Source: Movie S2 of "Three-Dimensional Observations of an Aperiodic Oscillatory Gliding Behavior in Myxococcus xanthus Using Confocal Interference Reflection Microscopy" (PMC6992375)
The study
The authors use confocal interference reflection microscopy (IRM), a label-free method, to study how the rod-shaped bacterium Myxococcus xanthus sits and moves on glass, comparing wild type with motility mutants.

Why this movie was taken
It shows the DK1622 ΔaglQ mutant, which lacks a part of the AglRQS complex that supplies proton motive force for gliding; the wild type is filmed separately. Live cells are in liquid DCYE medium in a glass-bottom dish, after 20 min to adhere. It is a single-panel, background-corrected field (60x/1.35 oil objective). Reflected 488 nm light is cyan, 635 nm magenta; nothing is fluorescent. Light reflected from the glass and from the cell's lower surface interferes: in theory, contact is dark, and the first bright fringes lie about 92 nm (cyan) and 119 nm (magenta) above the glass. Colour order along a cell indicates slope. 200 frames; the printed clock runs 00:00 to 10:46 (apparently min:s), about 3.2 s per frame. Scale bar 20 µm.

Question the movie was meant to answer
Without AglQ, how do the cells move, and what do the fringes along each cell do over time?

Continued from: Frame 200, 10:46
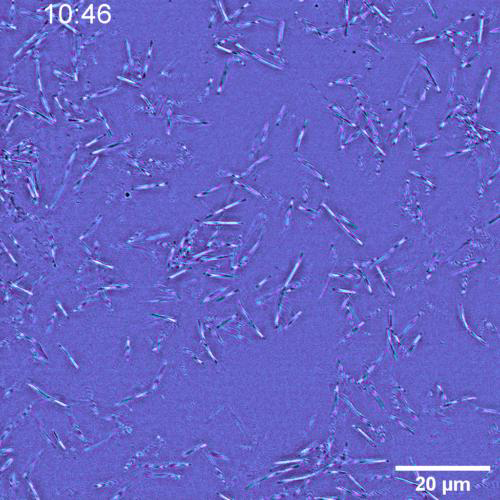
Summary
*M. xanthus* normally glides using proton-driven Agl–Glt motors at focal adhesions and twitches by retracting type IV pili. Deleting *aglQ* should disable the first and spare the second. The cells remained restless throughout. Within 32 s rods had left, arrived and re-tilted. Some then made roughly axial runs of about 8–24 µm/min, often in opposed directions past stationary neighbours (02:55–03:14, 04:03–04:48, 07:11–07:37, 10:20–10:36), against a mean gliding speed of about 4 µm/min [PMC4014417]. Among level rods that could be followed for about 16 s or more, displacement was mostly along the cell axis, as a pull from a pole would give. Pilus retraction is the likeliest motor, though pili are invisible and local currents or Brownian motion probably contribute to some movements.

Attachment was patchy and reversible. Rods levelled into long fringes, banded again, pivoted about one end, or disappeared from the near-glass zone within seconds. Others held for a minute or more, including one left-hand cell that stayed level from about 02:45 to 05:34 before tilting up with its upper end in place. Files, bundles and stars formed and broke, usually within tens of seconds. A central crowd was still present at 10:46 despite this rearrangement, and cells had gathered along the lower edge after about 08:00.

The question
The movie answers most of it. Without AglQ, cells run, pause, swing and let go, alone or in short-lived files. Fringes rarely stay constant for long: along one cell they merge into a continuous stretch as it levels, then break into bands as it tilts. Runs at 04:03–04:48 and 07:11–07:37 show banding changing during movement, while the run at 10:20–10:36 shows that a flat cell can also move. The pivot at 05:34–06:00 suggests attachment at one pole.

The companion movies help with cause. Wild-type cells also level, tilt, link and leave within seconds, so this turnover is not peculiar to loss of AglQ. In the Δ*pilA* and Δ*aglQ* Δ*pilA* movies almost no level rods appear, where this field averages about 22 per frame. Staying near the glass here therefore seems to depend on PilA much more than on AglQ. That supports a pilus-driven motion without showing retraction: cell numbers above the glass are unknown in those movies, and pili also regulate exopolysaccharide [PMC4319316], so stickiness may be lost along with pulling. Absolute height stays uncertain, since a fringe's order is ambiguous, and identities are often uncertain across 3-s intervals.

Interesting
First, levelling did not predict staying: flat cells ran or vanished (01:24, 05:21–05:31). Closeness and adhesion strength may be separable. Because wild type behaves similarly, AglQ is not obviously what converts one into the other; brief pilus or polysaccharide holds may set dwell time. Moderately sure of the observation, unsure of the cause. Test: compare fringe dwell times in wild type, Δ*aglQ*, and mutants with pili that cannot retract or without exopolysaccharide, under gentle flow.

Second, the glass below and right of the central crowd stayed nearly bare throughout, while crowds persisted nearby and a new one built up at the lower edge. Cells may move preferentially among neighbours or over deposited polysaccharide. Low confidence; uneven settling could explain it. Test: stain polysaccharide, use a polysaccharide-deficient strain, and compare several fields.

Third, some files slid along their length together (02:55–03:31, 07:11–07:37, 09:18–09:34), suggesting that pull passes through contacts. Low to moderate confidence, because parallel movement or local flow would look similar. Test: label pili and mix in a few fluorescent cells lacking PilT, the retraction motor, to see whether they are towed.

